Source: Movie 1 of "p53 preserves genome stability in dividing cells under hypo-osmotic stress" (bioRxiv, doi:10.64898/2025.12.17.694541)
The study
The authors keep cells in diluted culture media for hours to days and ask how lasting hypo-osmotic stress affects cell growth and division. The main model is RPE-1, an hTERT-immortalised, near-diploid human cell line.

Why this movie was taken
It is part of the basic live-imaging description of the cell division cycle under each condition. The cells express H2B-mNeonGreen, a fluorescent histone that marks chromatin, shown here in grey. Three panels, left to right: Medium (undiluted, about 309 mmol/kg); Iso (medium diluted 1:1 with PBS, about 295 mmol/kg, a control for nutrient dilution); Hypo (medium diluted 1:1 with water, about 136 mmol/kg). Spinning-disk confocal, 40x objective; z-stacks (1 µm steps) every 4 min for 24 hr, analysed as maximum projections. This clip covers 00:00 to 02:16 h:min on the printed clock; the paper does not say how clock zero relates to the start of treatment. Scale bar 20 µm.

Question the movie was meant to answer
How do the chromatin and nuclei of cells behave over time in each medium, and does this differ between the three conditions?

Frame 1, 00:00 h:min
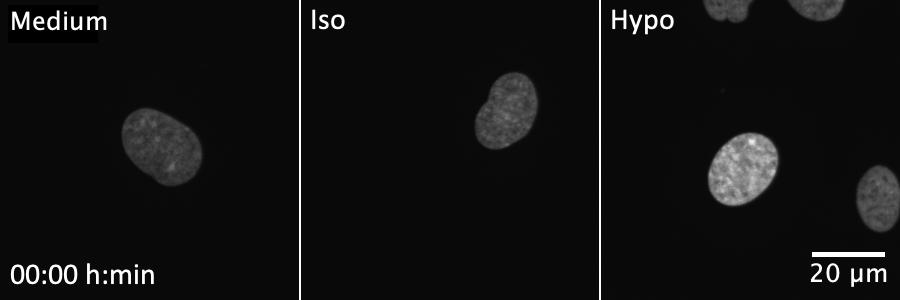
Each RPE-1 cell carries its genome in a nucleus, where H2B-mNeonGreen is built into nucleosomes, so the signal maps DNA packing; cytoplasm, membrane and spindle are unlabelled. In a normal cycle, chromatin stays loosely packed through interphase, condenses in prophase, aligns on the spindle, separates in anaphase and decondenses inside two new nuclei.

Hypotonic medium challenges this because water enters the cell and the nucleus tends to swell with it. From other work, mammalian cells then release chloride, potassium and organic osmolytes, partly through LRRC8 channels, and recover much of their volume within tens of minutes. The experiment asks whether chromatin and division proceed normally when the dilution lasts; Iso separates loss of nutrients from loss of osmolality.

All the nuclei appear to be in interphase: they have smooth, continuous borders and mottled chromatin, with no separate chromosomes. The Medium and Iso nuclei are shallowly indented, a common RPE-1 shape. The main Hypo nucleus, about 20 µm long, is not obviously larger than theirs, so gross swelling is not evident, although starting sizes are unknown. Its stronger H2B signal and coarse texture could mean higher reporter expression, G2 DNA content or early condensation; its dimmer Hypo neighbours argue against a uniform effect of the medium.

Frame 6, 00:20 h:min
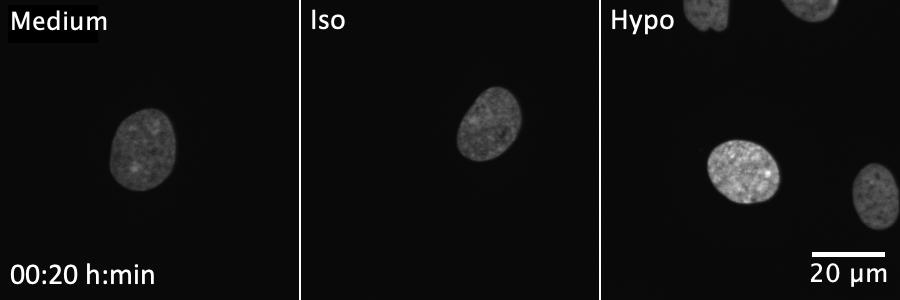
The cytoskeleton is turning and shifting these interphase nuclei while their chromatin stays interphase-like. In Hypo, a compact H2B-rich focus travels with the long axis of the main nucleus through roughly 75° in 20 min, stepwise in one direction, so the nucleus is rotating as a body and its chromatin is not just rearranging inside. The Medium nucleus turns by perhaps 50° and shifts a few micrometres, so rotation is not specific to osmotic stress. The Iso nucleus mainly translates. In other cells, dynein pulling on microtubules, and actin coupled to the envelope by nesprin-SUN bridges, drive such movement; either could act here, both unlabelled.

The Medium and Iso nuclei show shallower indentations, probably because cytoskeletal forces on the envelope changed, although tilting could contribute. The Hypo nucleus shows no clear swelling, and its coarse texture has not resolved into chromosomes, so early condensation remains unproven. G2 or stronger reporter expression still fit.

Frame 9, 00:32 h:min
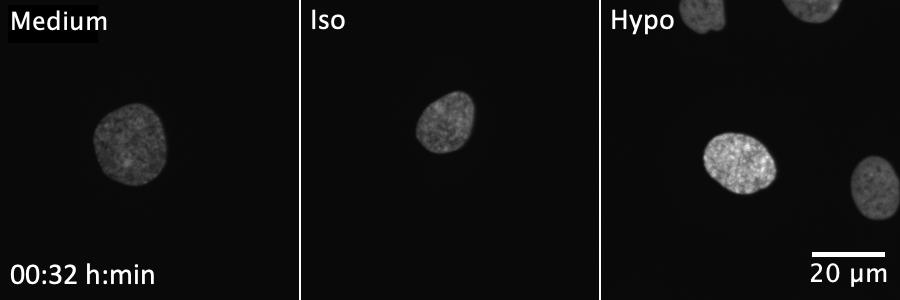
The Iso cell is carrying its nucleus along quickly, about 12 µm in 12 min in one direction, so the cell itself is probably migrating, although its edges are unlabelled. The nucleus also loses roughly a fifth of its projected area, with the clearest narrowing in the last 4 min, and its H2B signal rises slightly. It has probably become taller and less flattened as actin or adhesion tension eased. Tilting could contribute, and real volume loss cannot be excluded in projections. The Medium nucleus moves about 4 µm and becomes broader and rounder, so nuclear shape changes without hypo-osmotic stress.

The main Hypo nucleus has nearly stopped rotating and has not swollen. Its chromatin looks more granular, and the H2B-rich focus no longer stands out. Because a maximum projection should keep a bright focus at any depth, it has probably dispersed or been matched by brightening chromatin around it. This modestly favours early condensation in a G2 cell, but the border is intact and no chromosomes are distinct. Its neighbours keep their interphase texture.

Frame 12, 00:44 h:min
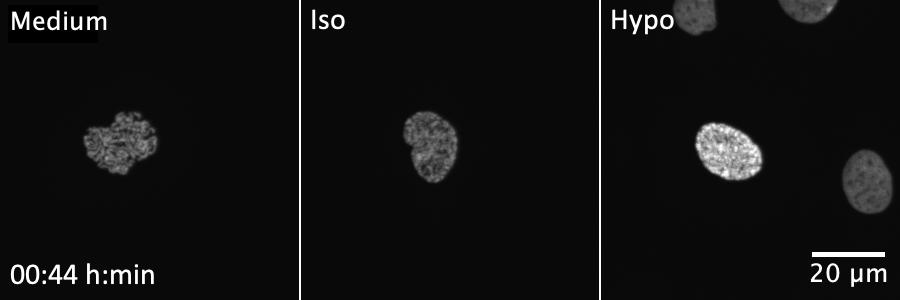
All three main cells are now entering mitosis. CDK1-cyclin B probably drives this, with condensin II beginning to compact the chromosomes inside the nucleus. The Medium cell is furthest along: its nucleus tapers and becomes granular, then bilobed, and by 00:44 H2B resolves into distinct threads with a ragged outline. The envelope is therefore probably breaking down, though it is unlabelled. The Iso chromatin becomes thread-like by 00:44 while a deep cleft forms, consistent with prophase. In other cells, envelope-anchored dynein pulls on centrosomal microtubules, indenting and helping to tear the envelope; that could explain both deformations.

The Hypo chromatin coarsens steadily and its H2B signal brightens as the nucleus contracts slightly, so early condensation is now the best reading. Its smooth oval outline suggests an intact envelope. Its neighbours stay in interphase, so the medium alone does not cause this compaction. The Iso narrowing at 00:32 was probably early mitotic rounding rather than migration-related relaxation. One cell per condition cannot establish a timing difference.

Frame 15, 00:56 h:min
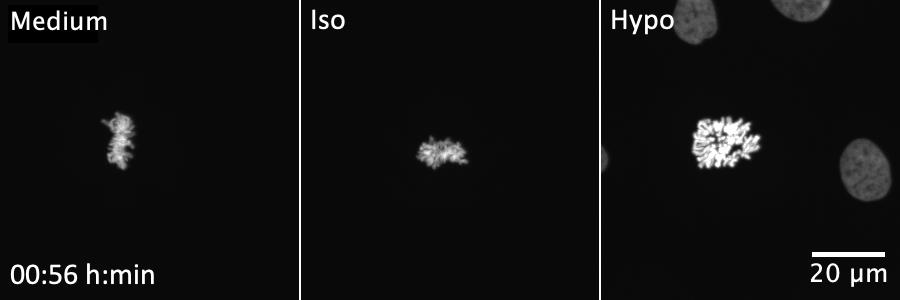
The new spindles are capturing the chromosomes in all three cells and gathering them toward the equator, so hypo-osmolality has not stopped this Hypo cell from entering prometaphase. The Medium chromosomes collapse into a ragged cluster by 00:48 and a bar by 00:52, a plate seen edge-on with one arm still projecting. The Iso cleft deepens, its chromosomes separate as an open C at 00:52, and they form a plate by 00:56. That C probably wraps around the growing spindle, supporting the earlier centrosome explanation for the cleft.

The Hypo outline breaks into distinct chromosomes between 00:48 and 00:52, suggesting envelope breakdown at about the same time as in Iso. By 00:56 rod-like arms radiate outward around darker central gaps. In other cells, such rosettes form as kinetochores gather around the spindle while chromokinesins push arms outward. This spindle may point toward the viewer, so the broader array need not mean slower alignment, and the clearer separation of its chromosomes cannot be credited to osmolality.

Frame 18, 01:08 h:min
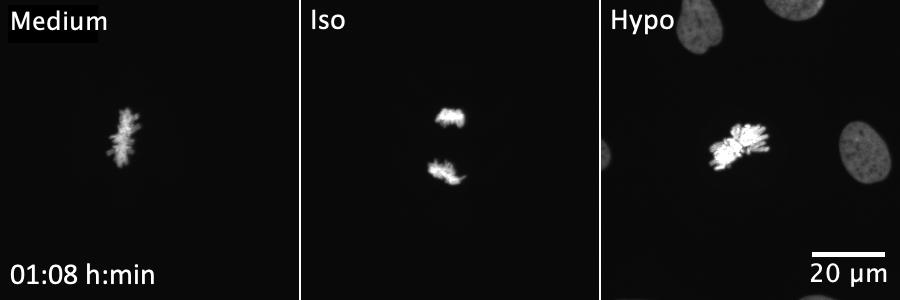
The Iso cell has passed the spindle checkpoint, and its sister chromatids are moving apart. Its plate tightens by 01:00, then splits into two parallel sets by 01:04. This onset probably reflects APC/C-Cdc20 destroying securin and cyclin B, freeing separase to cut cohesin. The sets move from roughly 7 to 15 µm apart in the next 4 min while becoming narrower and denser. In other human cells, kinetochore-fibre shortening and spindle elongation together produce such separation. The strand linking the sets at 01:04, probably trailing arms, is no longer visible.

The Medium cell draws in its projecting arm but stays at metaphase, its plate swinging and returning, probably as cortical dynein rocks the spindle. The Hypo chromosomes pack from the rosette into an oblique, two-lobed band, consistent with ongoing congression in a spindle turning side-on. Arms fanning outward and a joined waist argue against anaphase. Hypo trails Iso, but so does Medium, so this is not yet evidence for an osmotic delay.

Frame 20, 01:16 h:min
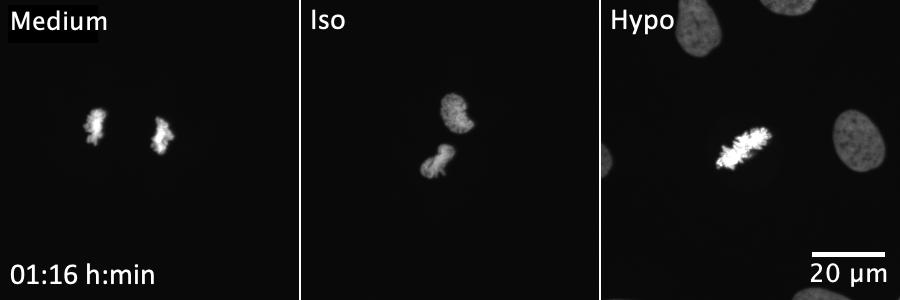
The Medium cell has now satisfied the spindle checkpoint: its sister sets are already about 15 µm apart at 01:12, with arms trailing toward the midzone because kinetochores lead. They reach about 18 µm by 01:16 and the arms draw in, so separation is slowing, probably as late spindle elongation takes over.

The Iso cell is entering telophase. Its sets stop separating and end slightly closer, about 14 µm apart, while their H2B signal falls and their outlines become smoother. One set tilts into a broad disc at 01:12, then turns edge-on again but stays dim, so decondensation, not tilt alone, explains the change. CDK1 inactivation and phosphatases probably drive this as envelopes reassemble, unseen here.

The Hypo lobes merge into one tighter plate, supporting continued congression into metaphase. Roughly 24 min after apparent envelope breakdown it has not split, but Medium took about as long, so a hypo-osmotic delay remains unproven.

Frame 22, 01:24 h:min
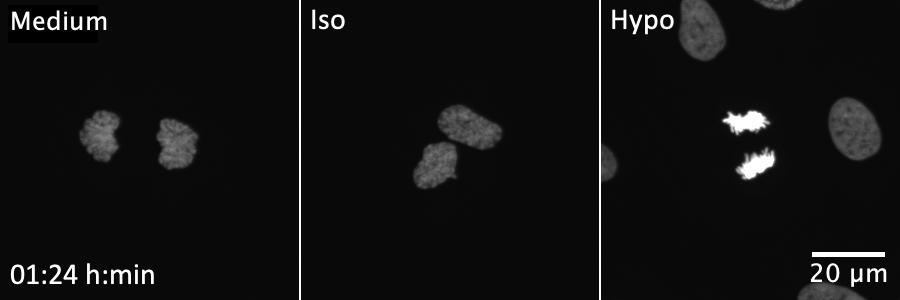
The Hypo cell has now satisfied the spindle checkpoint, so this low osmolality does not prevent sister separation. Its plate has split by 01:20 into sets about 9 µm apart, with arms trailing toward the midzone. An isolated H2B-positive piece lies between them near one end of the former plate, either a lagging chromatid or a trailing arm tip. By 01:24 it is no longer visible, so it probably joined a set, while the sets reach about 12 µm apart and their axis turns roughly 30°. This separation looks modest beside the other cells, but spindle tilt and unknown onset within the 4-min gaps could explain that. Anaphase follows apparent envelope breakdown by roughly 24–32 min, close to Medium.

A second, dimmer Hypo cell, cut by the edge of the field, is probably entering prophase: its chromatin turns clearly granular inside a smooth border while the other neighbours keep their interphase texture. Mitotic entry here is therefore not peculiar to the brightly labelled cell.

The Medium cell enters telophase: its sets dim and broaden into lobed masses, indented toward each other. The Iso daughters keep expanding and smoothing, now nearly touching. Nuclear import through reassembled envelopes probably drives this growth alongside decondensation, while the Hypo chromosomes remain compact because that cell is at an earlier stage.

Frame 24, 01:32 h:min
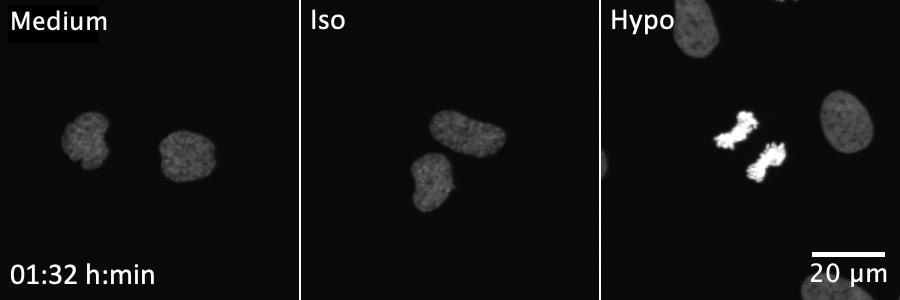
The Hypo cell has stalled its chromosome separation. Its sister sets stay about 12 µm apart while their axis swings back by 25–30°, mostly by 01:28, returning close to its orientation at 01:20, probably as astral microtubules rock the spindle. Tilt could hide some elongation, but Medium reached 18 µm and Iso 15 µm. The Hypo sets flare at both ends and keep ragged arms 12–16 min after anaphase onset, and have broadened by only about a tenth, whereas the Medium sets had more than doubled in area by that stage and both other cells had dimmed. The earlier stage alone therefore no longer explains their compactness. Mitotic exit may be slower here, perhaps through late CDK1-substrate dephosphorylation or nuclear reassembly; saturated H2B could mask dimming, though not the ragged, compact outline, and this is one cell.

The second Hypo cell probably breaks down its envelope: a smooth-bordered prophase nucleus at 01:28 gives way by 01:32 to separate chromosome tips at the field edge, with the rest out of view.

The Medium daughters move from 21 to 27 µm apart, probably as the daughter cells spread apart. One nucleus rounds and expands; its sister keeps a midzone-facing notch. The Iso nuclei stay dim and interphase-like, one elongating and the other retaining a small projection, perhaps from a trailing arm.

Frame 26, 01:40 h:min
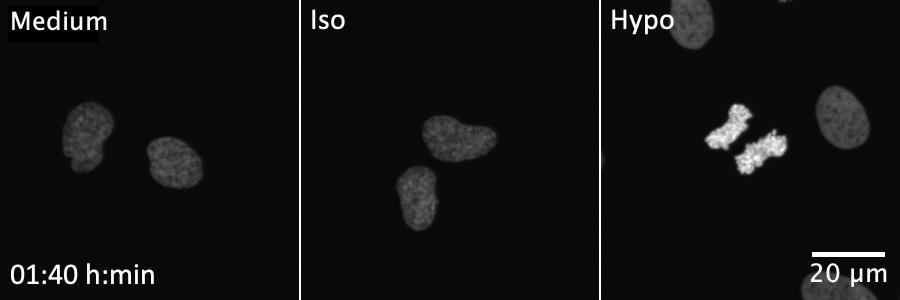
The Hypo cell is entering telophase, so its mitotic exit is slow rather than blocked. By 01:36 its sister sets dim, broaden and show a granular interior, and by 01:40 the loss of H2B signal continues while fine arm tips merge into blunt lobes. Chromatin is probably loosening as CDK1 substrates are dephosphorylated and envelopes re-form. Clear dimming comes 16–20 min after anaphase onset, against roughly 8–16 min in the other cells. Saturation could have hidden an earlier start to the dimming but not to the broadening, and by 01:40 the sets have grown in area by only about half, where the Medium and Iso sets had at least doubled by 20 min after onset; this is one cell. The sets remain about 11 µm apart, so they decondense without having elongated further. A small knob persists on one, on the side facing its sister, probably a trailing arm.

The Medium daughter nuclei close from 27 to about 25 µm, perhaps as the respreading cells shift them, and the notched nucleus enlarges as its notch opens. The Iso daughters separate from roughly 16 to 19 µm, consistent with spreading apart, while one nucleus develops an indentation.

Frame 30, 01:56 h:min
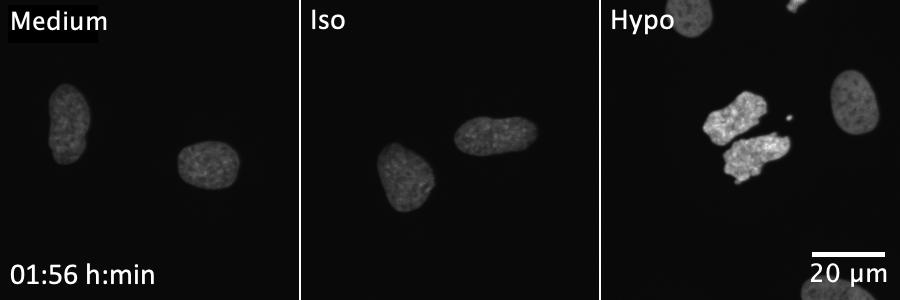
The Hypo daughter nuclei are expanding and decondensing, but a small piece of chromatin has been left outside them. Both sets broaden steadily, to about 1.7 times their area at 01:40, as H2B dims, probably through chromatin loosening and nuclear import. Their centres stay about 11 µm apart, so growth narrows the gap. At least 36 min after anaphase onset their outlines remain lobed, whereas Iso and Medium smoothed sooner; this strengthens the case for slow nuclear reassembly in this one cell.

By 01:44 the knob has gone and a compact, roughly 1.5 µm H2B-rich body lies within 2 µm of that nucleus. It almost touches it at 01:48, then drifts to about 4 µm away by 01:56. The knob was therefore probably a poorly incorporated chromosome or fragment, not simply a trailing arm, and the brief approach did not recapture it. The body may become a micronucleus, but its envelope is unlabelled and osmolality cannot be blamed from one division. The second Hypo cell still shows condensed chromosomes at the field edge, so it remains in mitosis at an unresolved stage.

The Medium nuclei separate steadily from 25 to 40 µm, and the Iso nuclei from 19 to 27 µm, mostly in the last 4 min, probably as daughters migrate apart; abscission cannot be judged.

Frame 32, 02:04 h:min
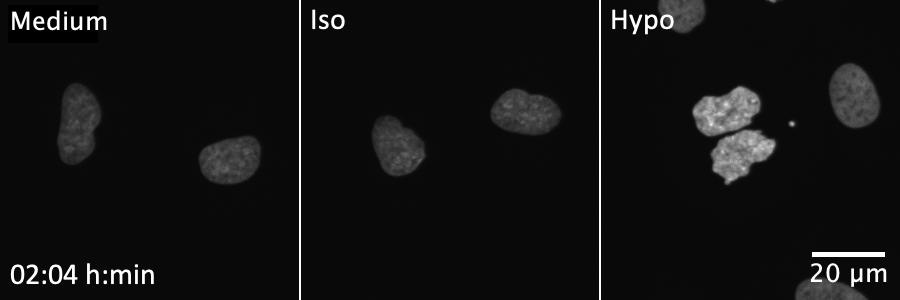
The Hypo daughters are still rebuilding their nuclei at least 44 min after anaphase onset, and the two sisters now differ. The one whose outline was already smoother fills out into a rounder, two-lobed nucleus, while the other stays ragged with a small protruding knob. H2B dims a little further in both and the last dense patch in the ragged one evens out, so decondensation continues. Because the sisters left the same mitosis together, slow CDK1 inactivation alone does not explain the difference; uneven chromosome packing or local envelope assembly probably contributes.

The excluded H2B-rich body stays compact and barely moves while both nuclei shift away from it, so it has not been recaptured. A micronucleus remains plausible but unproven.

The Iso nuclei separate from 27 to about 36 µm, mostly by 02:00, and become shorter and indented, probably reshaped by the cytoskeleton. The Medium nuclei separate only slightly, as both move the same way and one indents again.

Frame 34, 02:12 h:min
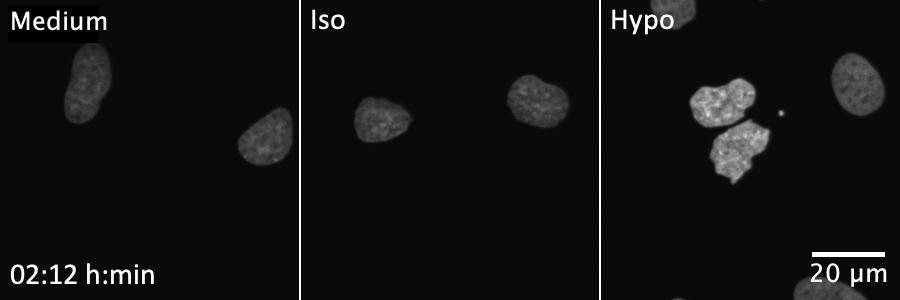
The Medium and Iso daughters are moving on as interphase cells, while the Hypo daughters remain close together, still finishing nuclear rebuilding. The Medium nuclei separate from about 42 to 51 µm and the Iso nuclei from 36 to 43 µm, probably as the respread cells migrate. One Iso nucleus loses its side lobe and becomes a teardrop with its point trailing toward its sister, so it is probably being turned and stretched by cytoskeletal pull.

At least 52 min after anaphase onset, the Hypo nuclei are only about 13 µm apart. Iso at a similar age had reached 27 µm and Medium about 40, so this pair has probably respread or migrated less, though neighbouring cells could also limit it. Their nuclear growth has nearly levelled off at about 175 µm² each, similar to the Medium daughters, so slow expansion has not left them visibly smaller here. One sister stays smoother and two-lobed, while the other keeps its scalloped border and knob, with little further decondensation.

The excluded H2B-rich body comes slightly closer to the ragged nucleus, its gap closing from roughly 6 to 5 µm. It therefore is not simply being left behind, and may share that daughter's cytoplasm, but it remains separate and compact.

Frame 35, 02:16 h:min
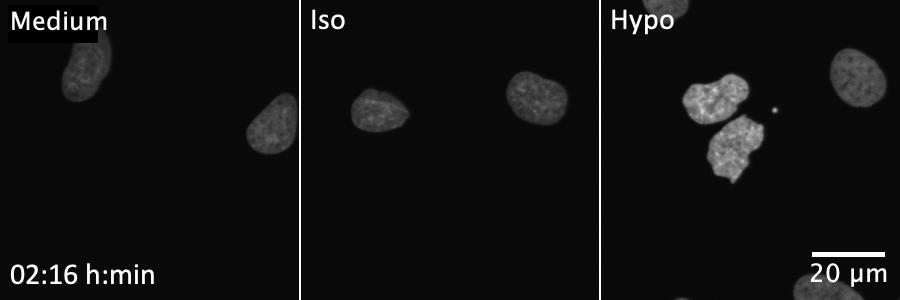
The cytoskeleton is still reshaping the interphase nuclei in Medium and Iso, while the Hypo daughters remain close together with only slight further remodelling. The pointed Iso nucleus gains a sharp H2B-rich line along its length, probably a crease where its envelope and peripheral chromatin have folded. One Medium nucleus, partly hidden by the printed label, shows a similar faint curved line along one flank, so folding is not specific to osmotic stress. The Medium sisters move by roughly 6 and 3–4 µm, mainly in the same direction, so they add little separation.

At least 56 min after anaphase onset, the Hypo ragged nucleus barely changes in size. One flank smooths and its texture looks a little finer, but the knob remains. The excluded body moves with the daughters by roughly 2 µm but stays about 4 µm from the ragged nucleus, so its approach has nearly paused. This co-movement fits a shared cytoplasm, while its envelope and fate remain unknown.

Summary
A dividing cell packs its genome into chromosomes, attaches them to a spindle, separates the sister chromatids and rebuilds two nuclei; H2B reports the DNA packing throughout. All three followed cells began in interphase (00:00), with nuclei that turned or shifted. By 00:44 their chromatin was condensing, furthest in Medium. The envelopes, unlabelled, probably broke down between 00:40 and 00:48 in Medium and at 00:48–00:52 in Iso and Hypo, and spindles then gathered the chromosomes into plates.

Sisters had separated by 01:04 in Iso, 01:12 in Medium and 01:20 in Hypo, presumably after APC/C-Cdc20 released separase. Medium and Iso chromatin soon dimmed and smoothed into nuclei, which were 51 and 43 µm apart by 02:12. The Hypo sets stalled about 12 µm apart and began clear dimming only by 01:36. Their nuclei were still lobed and only about 13 µm apart at 02:12, with a small H2B-rich body outside them. The Hypo nucleus showed no gross swelling before mitosis. Most of its neighbours kept their interphase texture, but a second, dimmer Hypo cell at the field edge condensed its chromatin from about 01:20 and had separate chromosomes by 01:32.

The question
The movie answers this partly. It clearly shows that a cell in each medium can condense, align and separate its chromosomes and start rebuilding nuclei (00:44–01:24). Probable envelope breakdown to anaphase took about 20–32 min in Medium, 8–16 in Iso and 24–32 in Hypo, so it gives no evidence of a Hypo-specific mitotic delay. Delay can happen, though: a Hypo cell in the authors' Movie 5 stayed rounded for over 80 min before dividing.

The Hypo cell differs after anaphase: separation is shorter (01:32), dimming later (01:40), nuclei stay lobed (01:56–02:16) and chromatin is excluded. Its chromatin doubled in projected area only 24–32 min after anaphase onset, against 8–16 in Medium and 12–20 in Iso, a comparison that saturation affects little. With one complete division per condition, brighter H2B in Hypo and unknown time since dilution, these differences cannot be assigned to osmolality from this clip. They do fit the authors' wider count of errors in roughly 30% of Hypo mitoses against 5% in controls. The clip is too short for whole-cycle length.

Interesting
1. The Hypo cell leaves out a compact chromatin body (01:44–02:16), after an isolated piece between the separating sets at 01:20. A merotelic attachment or chromosome fragment could explain it. The two pieces appear near opposite ends of the chromosome sets, so they may well be different unless the spindle rolled. Exclusion is fairly certain, a micronucleus unproven. Test with centromere and lamin B1 labels, scoring many divisions with matched H2B expression.

2. The Hypo sets stop separating early and rebuild smooth nuclei slowly, with one sister more ragged than the other, yet they reach a nuclear area like that of the Medium daughters by 02:12. Weak spindle elongation and uneven envelope assembly could both contribute. Confidence is moderate for this cell, low for a medium effect. Test with 3D pole distances, labelled tubulin, and BAF, lamin and nuclear-import reporters.

3. The Hypo daughters stay close while Medium and Iso daughters move apart. One micropatterned division in each of Movies 4 and 5 shows the same contrast about 40 min after separation (roughly 40 µm in Iso, 11 µm in Hypo). Reduced respreading or migration, late abscission or crowding could explain this. The proximity is clear, its cause is not. Test with membrane, adhesion and midbody markers at matched density, then restore osmolality.

